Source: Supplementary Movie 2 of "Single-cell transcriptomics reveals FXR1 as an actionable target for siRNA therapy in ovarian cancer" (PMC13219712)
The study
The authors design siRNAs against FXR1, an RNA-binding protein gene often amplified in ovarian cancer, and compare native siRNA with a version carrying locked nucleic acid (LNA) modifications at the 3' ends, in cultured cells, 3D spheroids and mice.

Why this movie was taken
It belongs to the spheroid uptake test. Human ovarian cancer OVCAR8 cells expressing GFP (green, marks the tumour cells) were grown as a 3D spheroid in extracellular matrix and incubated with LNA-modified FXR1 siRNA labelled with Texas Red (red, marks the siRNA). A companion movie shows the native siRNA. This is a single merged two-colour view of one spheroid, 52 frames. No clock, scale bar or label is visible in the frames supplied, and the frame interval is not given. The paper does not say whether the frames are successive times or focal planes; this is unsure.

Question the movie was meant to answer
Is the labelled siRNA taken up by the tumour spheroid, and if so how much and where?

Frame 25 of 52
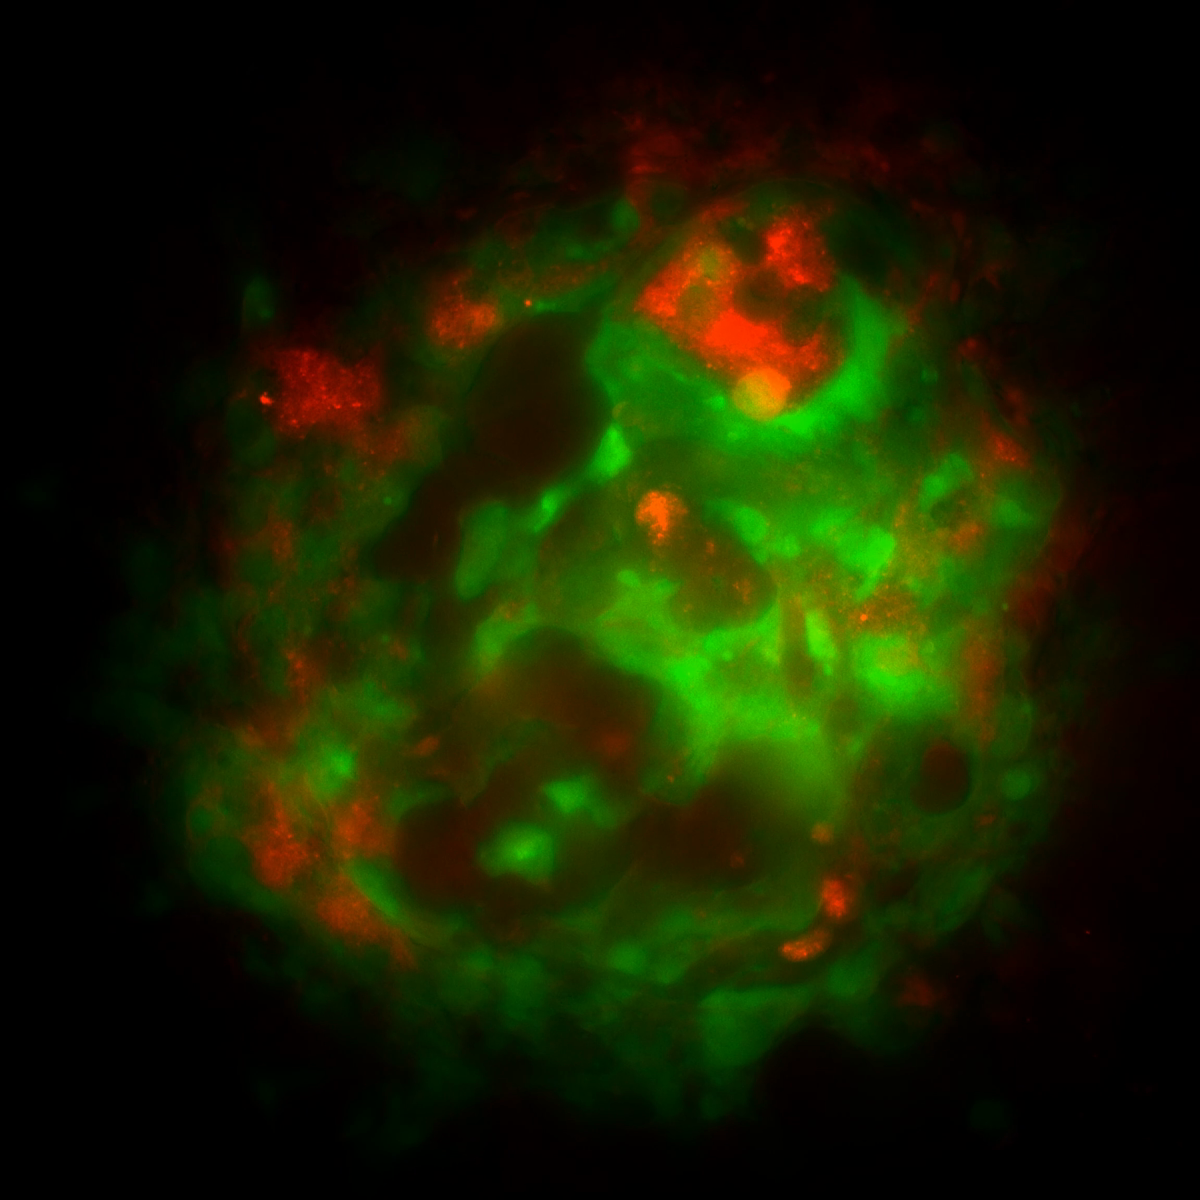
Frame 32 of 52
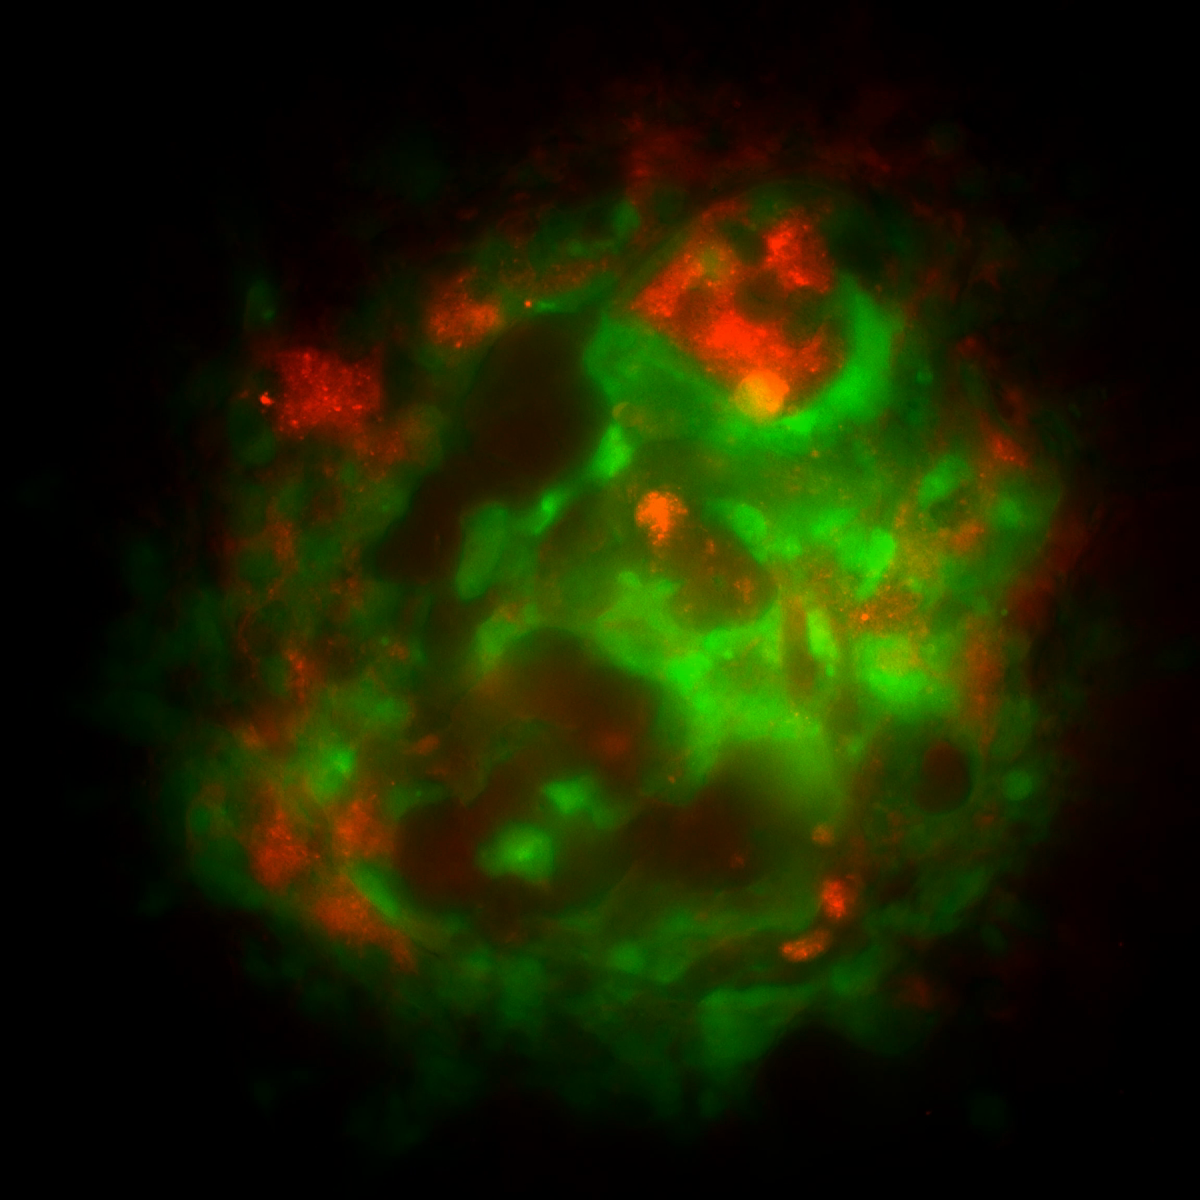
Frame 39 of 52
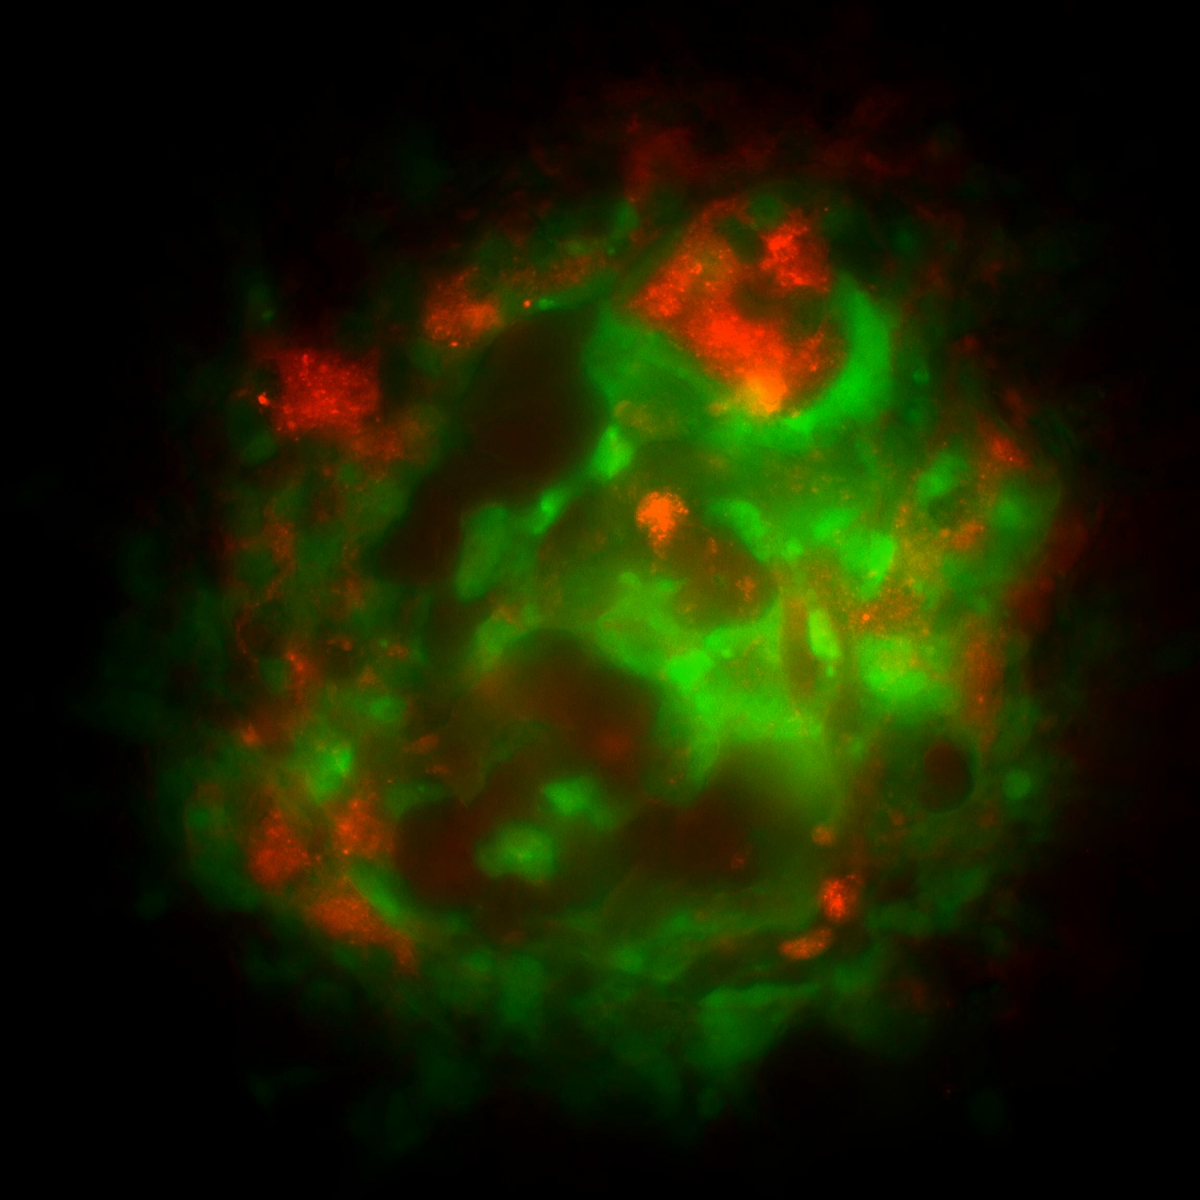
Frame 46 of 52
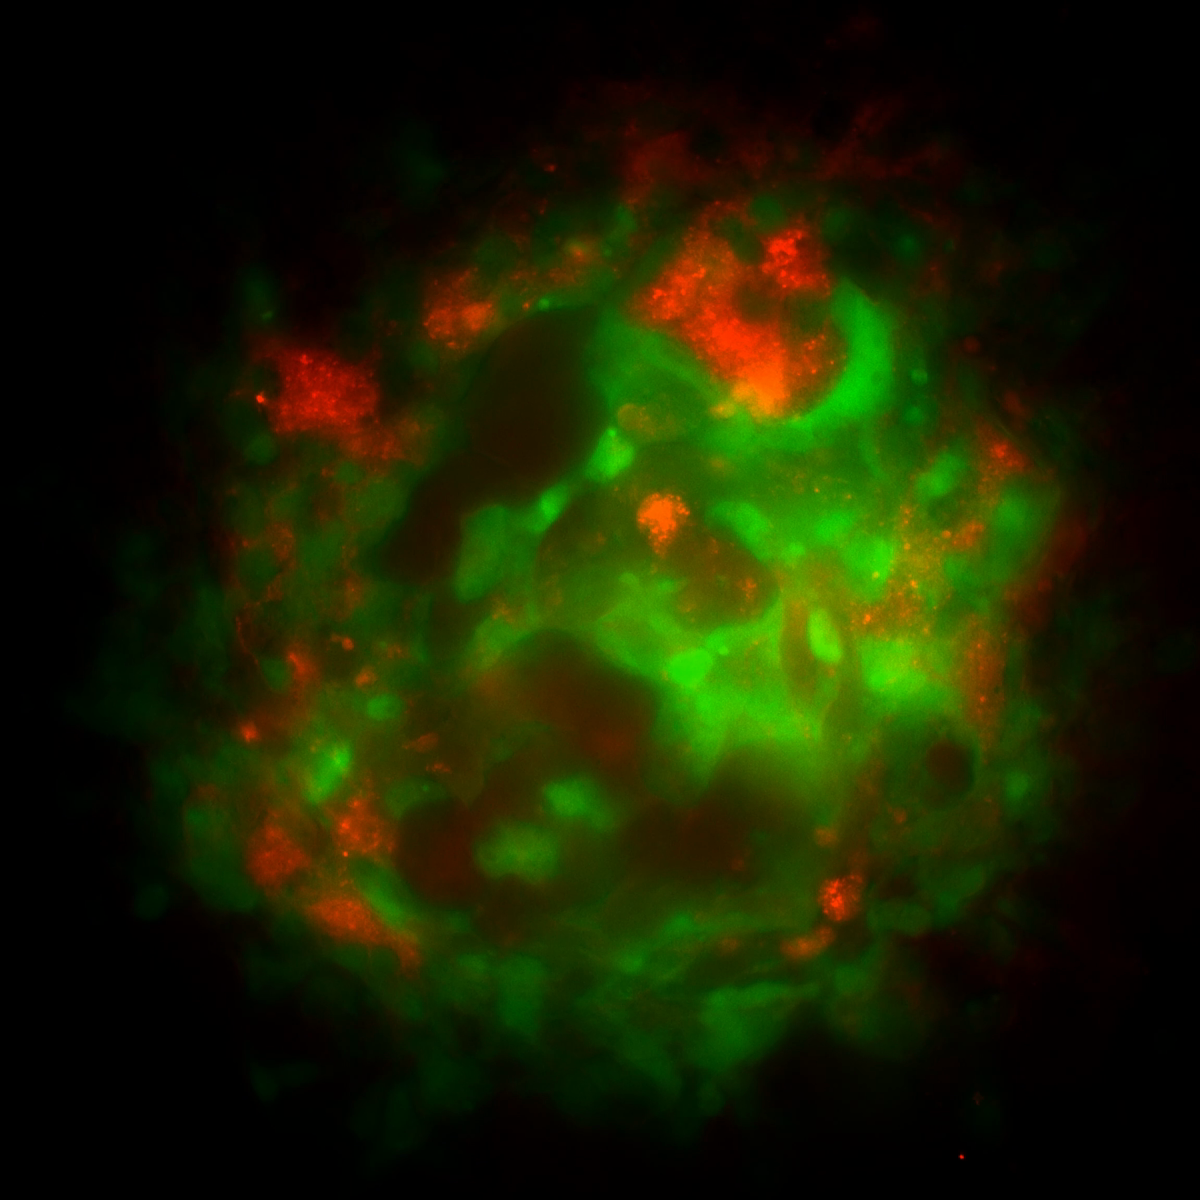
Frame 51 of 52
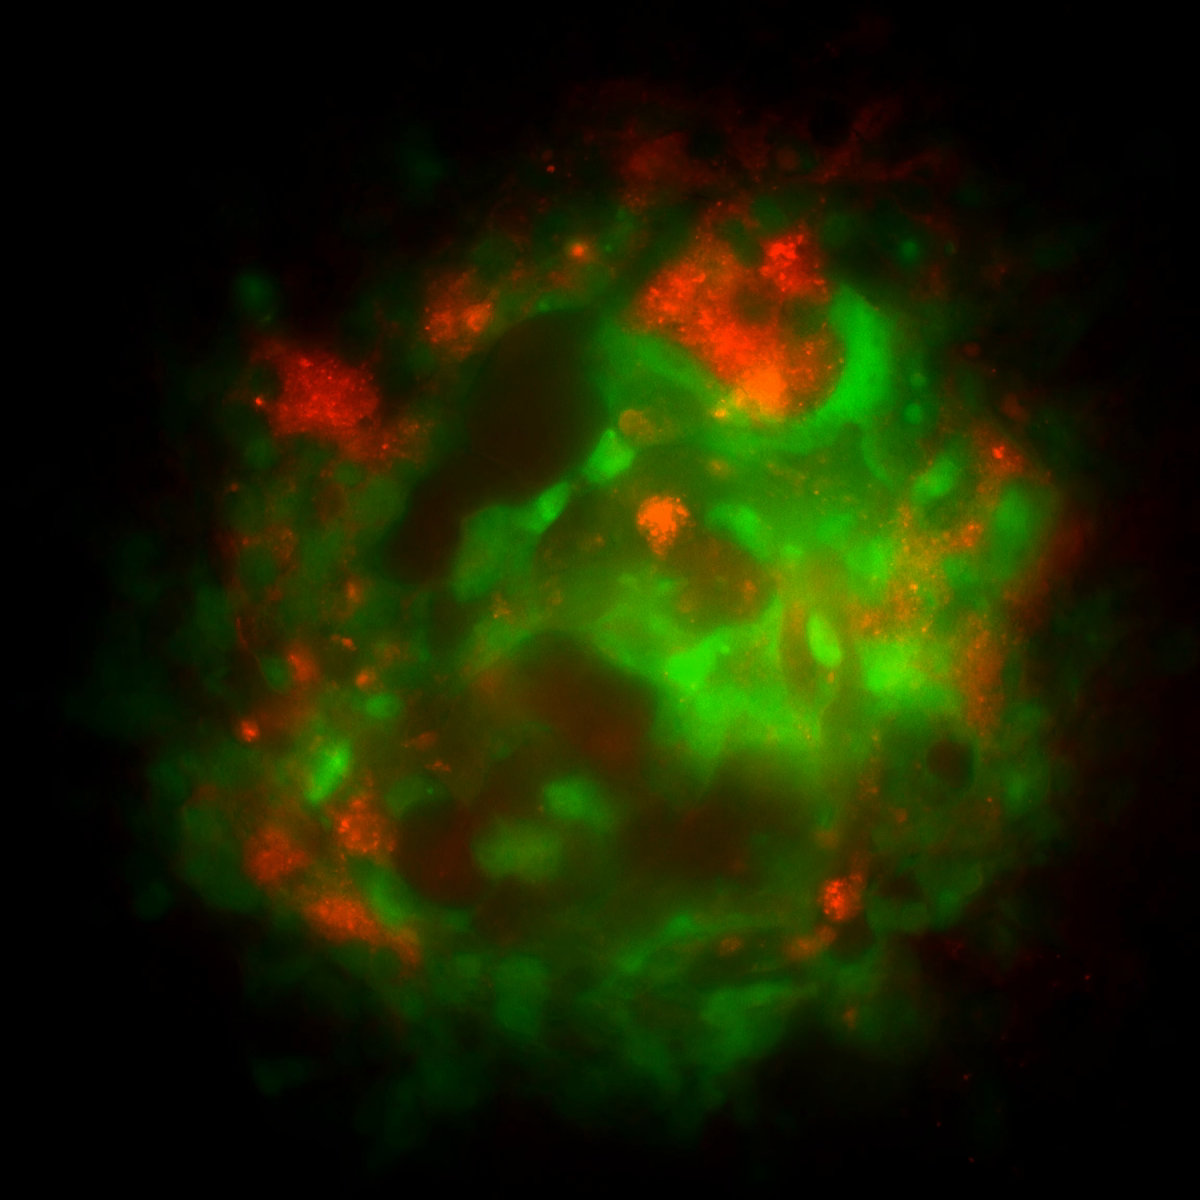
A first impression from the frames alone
A cell remnant loses GFP in one step and gains siRNA only afterwards. Seen: the body keeps a low-Texas Red rounded area inside a strongly labelled mass, loses its remaining GFP between frames 27 and 28, and its site gains Texas Red over later frames. Known: cytosolic GFP leaves quickly when the plasma membrane ruptures. Inference: the intact body excluded siRNA although surrounded by it, and failure opened it to binding. This order of events is the movie's best evidence that cell death can create a siRNA sink. It is one body, and labelled neighbours could have moved over it.

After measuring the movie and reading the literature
SiRNA signal rises where tumour cells lose GFP
In one tumour spheroid, red siRNA signal rose after 20 of 21 sudden losses of green protein at single spots, which is most simply read as siRNA entering cells that have burst, although no death dye was used to prove it.

What is missing comes first: no death dye, no optical sections, no frame interval, no single-colour control, and only one LNA spheroid. Cell rupture is inferred throughout; the order of colour changes is seen.

The first reader saw a rounded green body inside a siRNA-rich mass lose its GFP between frames 27 and 28 and gain red later. This is there. GFP fades from about frame 20, then falls from 72 to 53 in one frame, in one round patch. Red inside stays below the surroundings, sags, and then rises to match them by frame 51. As evidence for a cause this body is weak: its first red step may be crosstalk, it does not beat matched controls in the first frames, and the mass deforms while it fills.

I therefore searched the movie for every sudden local GFP loss and found 21, at 15 separate sites. Red rose after 20 of 21, and at 15 of 15 sites. It was flat before. Seventeen of 20 testable events beat 95% of sites matched for green and red, and at 15 of 17 testable sites the rise exceeded every earlier placebo time. Red went on rising after the first frame in 19 of 21. Nine of 15 sites began darker than their surroundings and ended over 10% brighter, which hints at retention.

The simplest reading is that intact cells exclude siRNA, and that membrane failure releases GFP and lets siRNA, or its freed dye, in. Published cytometry links GFP loss to membrane damage. The serious rival is colour crosstalk: red and green move inversely throughout the file, and subtracting the worst-case slope leaves 16 of 21 rises positive but only 7 above 0.1. Crosstalk does not explain long rises such as those at (366,684), (582,256) and (715,404).

In the native-siRNA movie 47 GFP losses gave no red gain above 0.1. Little red is present there, so this says nothing about LNA. Across the whole LNA spheroid, GFP change and red change are unrelated, so these events do not account for most of the signal. Nothing shows that the siRNA caused the deaths.

The paper shows what appears to be this spheroid as an uptake still; the text, Fig 2, Supplementary Fig 4 and legends that I read do not report the order. The nearest opened paper shows a labelled peptide binding dead cells. What remains new is the spot-by-spot order for siRNA in a spheroid: a useful caution. Next: a death dye, and laser-killing of single cells.

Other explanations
1. Colour crosstalk, unmixing or video chroma, about 12% as the main cause. For: small red and green changes are inversely related throughout, also where green rises; a 0.4 slope shrinks most rises (7 of 21 above 0.1). Against: live cells that exclude siRNA would give the same inverse relation; red goes on rising for many frames after green has settled (19 of 21); the sign is opposite in the native movie. It can explain the focal body's first step.
2. Movement or focus, about 8% for the set, about 30% for the focal body's late gain. For: the red mass deforms by f46. Against: sudden losses with no neighbouring green gain, and red filling the old outline in the gallery examples.
3. Display rescaling, splice or bleaching, under 2%. The f13-14 jump is real (red mean 14.8 to 31.1) but excluded; bleaching would not clear one cell in one frame.
4. Regression to the ring value, about 2%. Controls matched on starting ratio stay flat and placebo times fail at 15 of 17 sites.
5. Loading first, death second, about 3%: red is flat before the loss, but faint loading is not excluded.

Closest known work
Nearest opened: PMC8110618, a dye-labelled peptide binds cells that lost membrane integrity and necrotic tumour, mimicking specific uptake. Same: dead cells act as a probe sink. Differs: peptide with a cyanine dye, no live ordering, no siRNA.
PMC6100089 (opened): GFP is lost with membrane damage and kept in early apoptosis. Differs: cytometry, no oligonucleotide.
PMC9140188 (opened): labelled siRNA dendriplex uptake and live-dead assays in spheroids, done separately.
PMC5962539 (opened): labelled siRNA entry into spheroids depends on serum; no death ordering in the passages read.
PMC6607116 (opened): PEI siRNA reaches the outer spheroid layer; no dead-cell sink in the passages read.
PMC9143973 (opened): fluorescent oligonucleotides in blood cells; no dead-cell sink in the passages read.
PMC3720895 (abstract only): swelling then rupture in necrosis.
General knowledge, not tested here: labelled oligonucleotides stain dead cells.
Left as new: the order, spot by spot, of GFP loss then siRNA signal gain inside a living spheroid.

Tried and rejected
Dead cells explain total uptake: rejected as unproven (spheroid-wide rho about -0.08). GFP-poor regions load first: not supported (rho +0.12). Tile seam at the focal body: the difference image is a round patch with no straight edge. Splice or rescaling at f27-28: frame-mean green is unchanged. Crosstalk as the only cause: tested by slope, by sign in the native movie, and by late rise; it remains a live rival for the first-frame step and for several small events. Native movie as evidence for an LNA effect: rejected, too little red. (310,884) as best proof: demoted, since its red does not rise further and it follows the display jump.

